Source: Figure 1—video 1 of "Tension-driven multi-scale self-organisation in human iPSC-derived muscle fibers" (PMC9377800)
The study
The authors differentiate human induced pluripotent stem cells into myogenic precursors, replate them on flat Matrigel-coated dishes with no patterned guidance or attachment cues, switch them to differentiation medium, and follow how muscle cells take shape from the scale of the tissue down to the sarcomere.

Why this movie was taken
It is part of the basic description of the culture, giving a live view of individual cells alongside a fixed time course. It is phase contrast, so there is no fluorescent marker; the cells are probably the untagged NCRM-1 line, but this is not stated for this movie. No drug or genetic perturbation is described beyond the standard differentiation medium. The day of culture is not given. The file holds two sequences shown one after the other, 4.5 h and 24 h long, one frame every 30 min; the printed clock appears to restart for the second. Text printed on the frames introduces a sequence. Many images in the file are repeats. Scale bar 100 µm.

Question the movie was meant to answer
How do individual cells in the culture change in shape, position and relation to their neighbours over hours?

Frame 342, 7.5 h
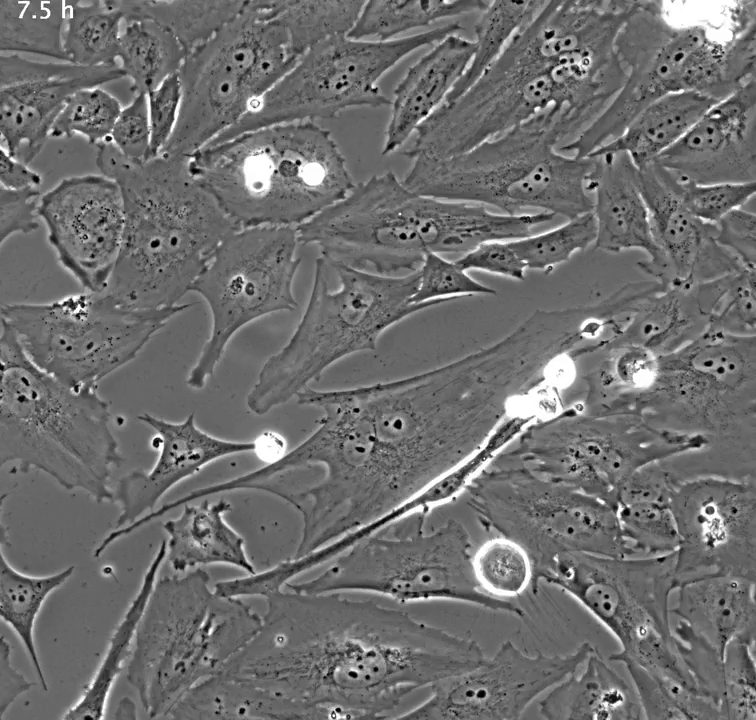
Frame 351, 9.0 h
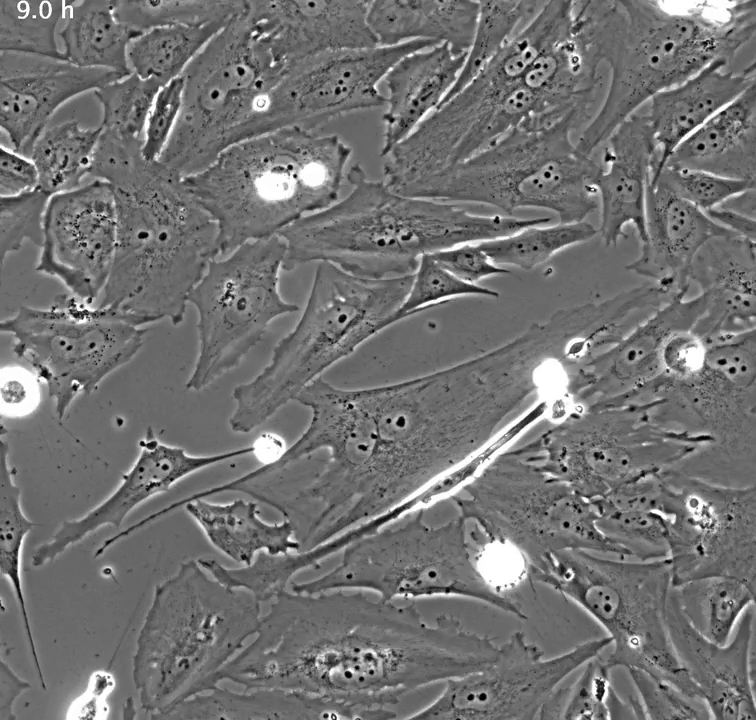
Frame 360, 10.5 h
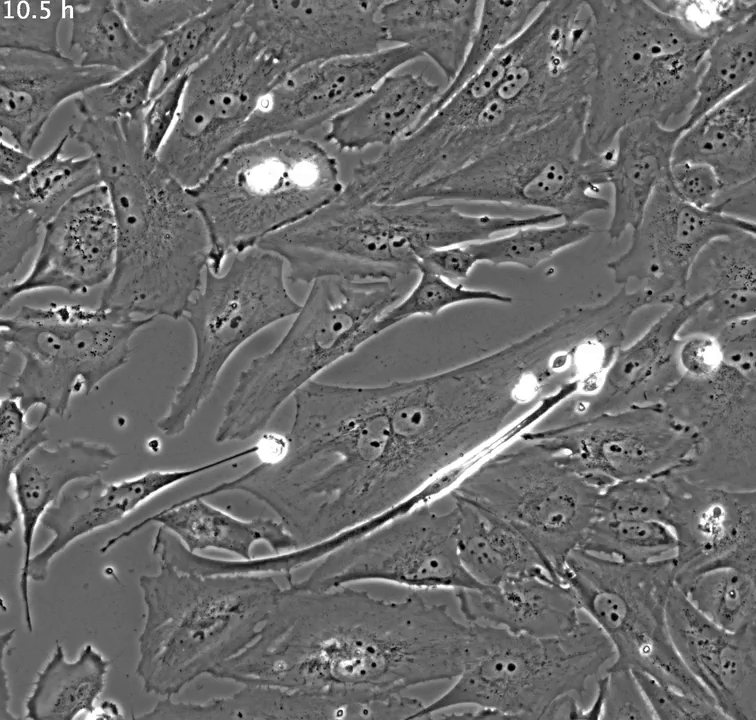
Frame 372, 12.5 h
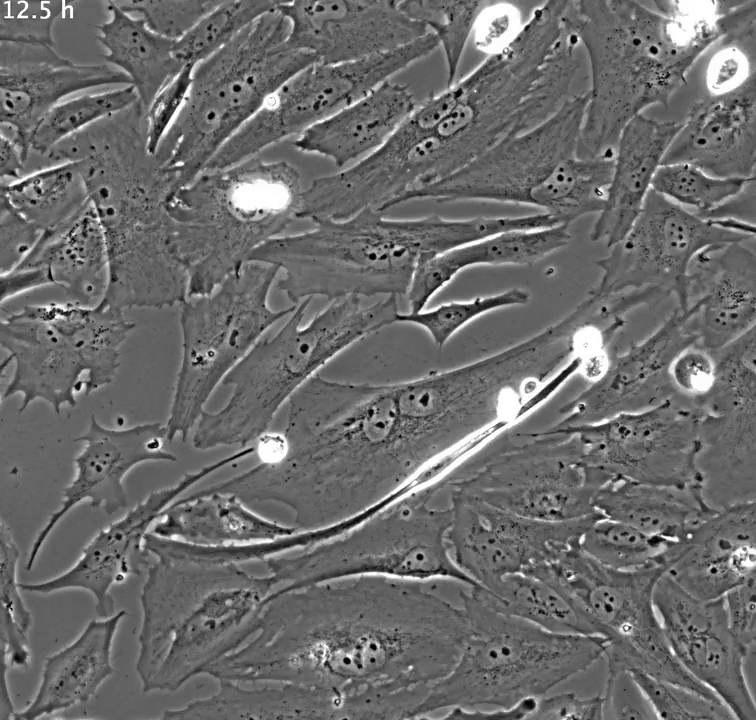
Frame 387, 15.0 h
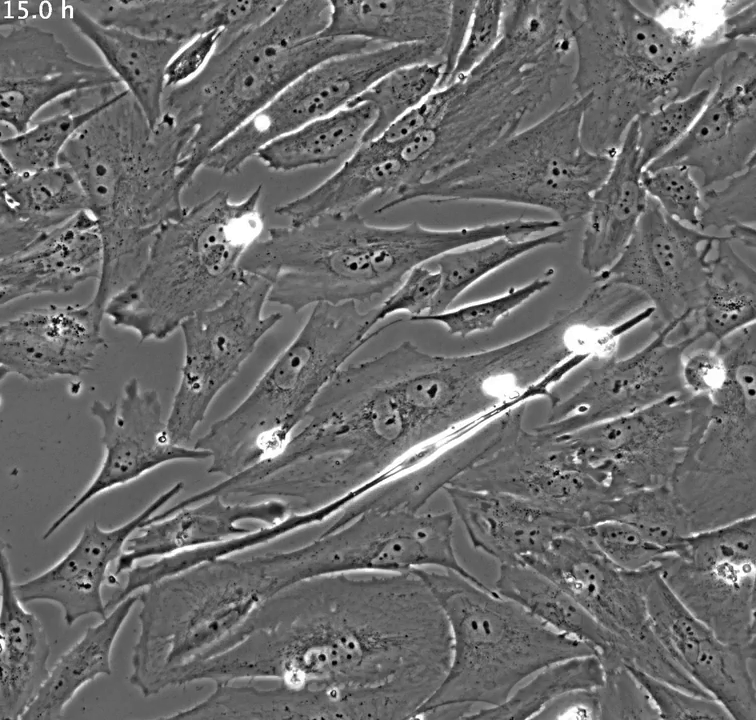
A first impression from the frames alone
The myotube straightens twice, each time as an adjacent cell rounds for mitosis. Seen: the fibre is curved or bulged at 7.0-7.5 h while a neighbour rounds, and is nearly straight by 9.0 h. At 21.5 h its upper part bows toward a second neighbour that is contracting; that neighbour divides by 22.5 h and the fibre is straight by 23.0-23.5 h. Established: mitotic rounding dismantles much of a cell's adhesion. Inference: neighbours may pull sideways on the fibre, so a dividing precursor briefly unloads it and lets end-to-end tension straighten it. Two coincidences cannot prove cause, but would link proliferation to fibre mechanics.

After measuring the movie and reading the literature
Muscle cell straightens once as a neighbour divides
One young muscle cell clearly lost a bend beside a dividing neighbour in one of the two claimed cases, but it straightened as much or more at other times with no division beside it, so the frames do not show that division lets it straighten.

The first reader saw one elongating myotube straighten twice, each time beside a cell entering division, and proposed that the dividing cell stops pulling sideways on it. The test that would decide this, many divisions against random times with minute-scale sampling, cannot be run here: there is one myotube and two divisions. Both divisions are real. Only one of the two straightenings is.

I measured how far the shaft departs from a chord between two points on itself. In the first event the neighbour has drawn back by 6.5 h, and the bend then grows, from 5.8 px at 6.5 h to 12.3 px at 7.5 h. It eases to about 8 px by 8.5-9.0 h and is 9.7 px at 10.5 h. That fall is about 3 µm by hand and less in the refined trace, near measurement error. The bulge lies where the rounding cell's strands still reach the shaft, which would suit a pull better than a release.

The second event is clear. The upper shaft is bent by 8-10 px (about 6-7 µm) at 20-21.5 h, then 7.6, 3.6 and 0.6 px at 22.0, 22.5 and 23.0 h. Automatic traces agree on the fall, though they place its start at 22.0-22.5 h. A spur on the fibre's own side shortens at 21.5 h and is gone at 22.0 h. The neighbour withdraws in the same interval, so the order of cause cannot be read.

The same cell straightens in three further episodes with no division beside it: at 1.0-3.0 h as a third arm withdraws, at 5.0-5.5 h as an upper kink goes, and at 13.5-14.5 h when its largest bend falls from 14.5 to 5.3 px. Two pairings in five are unremarkable (about 0.2 by a rough binomial, with episodes chosen after looking).

Loss of a side branch goes with three of the five straightenings, and the authors mark one such arm as a retracting extension. It is not a rule: two straightenings lack it, and a long branch lost at 18.0-18.5 h left the shaft bent. I therefore prefer spur withdrawal for the second event only, at about 0.5. That the spur carried load is inferred.

Cut myotubes in the paper recoil with a time constant near 20 s, so plain elastic release by anything should be quicker than the hour seen; slow remodelling remains possible. Mitotic cells acting on neighbours are known in epithelia. The passages read in the source do not discuss it, and no other movie could test it.

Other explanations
1. First reader's model: the dividing neighbour unloads the fibre. For: event 2 is close in time, straightening follows neighbour withdrawal, and spur and neighbour nearly touch at 19.5 h. Against: in event 1 the bend grows after withdrawal, the opposite sign; in event 2 spur and neighbour are visibly apart at 21.5 h with sag still 9.6 px. In the paper severed myotubes relax with a time constant near 20 s, so purely elastic release should finish within one frame rather than 1 h or more; slow adhesion remodelling could still be slow, so this is not decisive, and it weighs equally against a purely elastic spur release. Probability 0.12 for both events, 0.2 for event 2.
2. The rounding neighbour pulls the fibre through its strands. For: event 1's bulge appears at 7.0-7.5 h where strands reach the shaft. Against: 1 case, a few px. Probability 0.25 for event 1's bend.
3. Chance pairing. 2 of 5 episodes lie beside a division, with adjacent rounding filling about 4 of 24 h; rough binomial 0.2 (my arithmetic, episodes chosen after looking). Probability 0.5; compatible with the best reading.
4. End movement. The upper tip extends at 9.5 h and 23-24 h and cells round near the lower tip at 23.0 h. At 13.5-14.5 h the lower part straightens as the fibre lengthens past a crawling cell. Probability 0.3 as contributor.
5. Imaging artefact: debris hides the upper end at 6.5-9.0 h and weakens event 1; it does not explain event 2.

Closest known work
Nearest opened, for the idea: PMC7423972 (review). Mitotic cells lose adhesion, stay held by retraction fibres, may pull on neighbours in flat stretched epithelia, and exert forces on neighbours and substrate in MDCK layers. Same: mitotic cell acting on a neighbour. Differs: epithelium; no straightening of a neighbour.
Nearest opened, for this cell: PMC9377800 (source). Elongation, a retracting extension and axial tension; no division link in the passages read.
PMC2543113 (opened): zebrafish fast muscle precursors extend and retract protrusions, elongate and become uniform. Differs: embryo; no mitosis or curvature measurement.
PMC9106588 (abstract only): focal adhesion disassembly at mitotic entry.
Eight of ten searches used; none returned fibre curvature around dividing neighbours. Left as new: only the measured sag course in one myotube.

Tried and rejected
Automatic tracing followed one halo in the wide middle of the shaft. Centroid refinement was pulled by the spur and at 17.5-21.5 h scatters between 3.7 and 9.9 px. Upper-edge tracing had spreads up to 10 px before about 17 h, so only late values are used. Hand-read lines follow the obvious loss of the bend at 22-23 h, which is the positive check. My first reading, that side-branch loss explains straightening in general, was narrowed after a check showed a branch loss at 18.0-18.5 h without straightening. Figure 2-video 1 is too coarse.

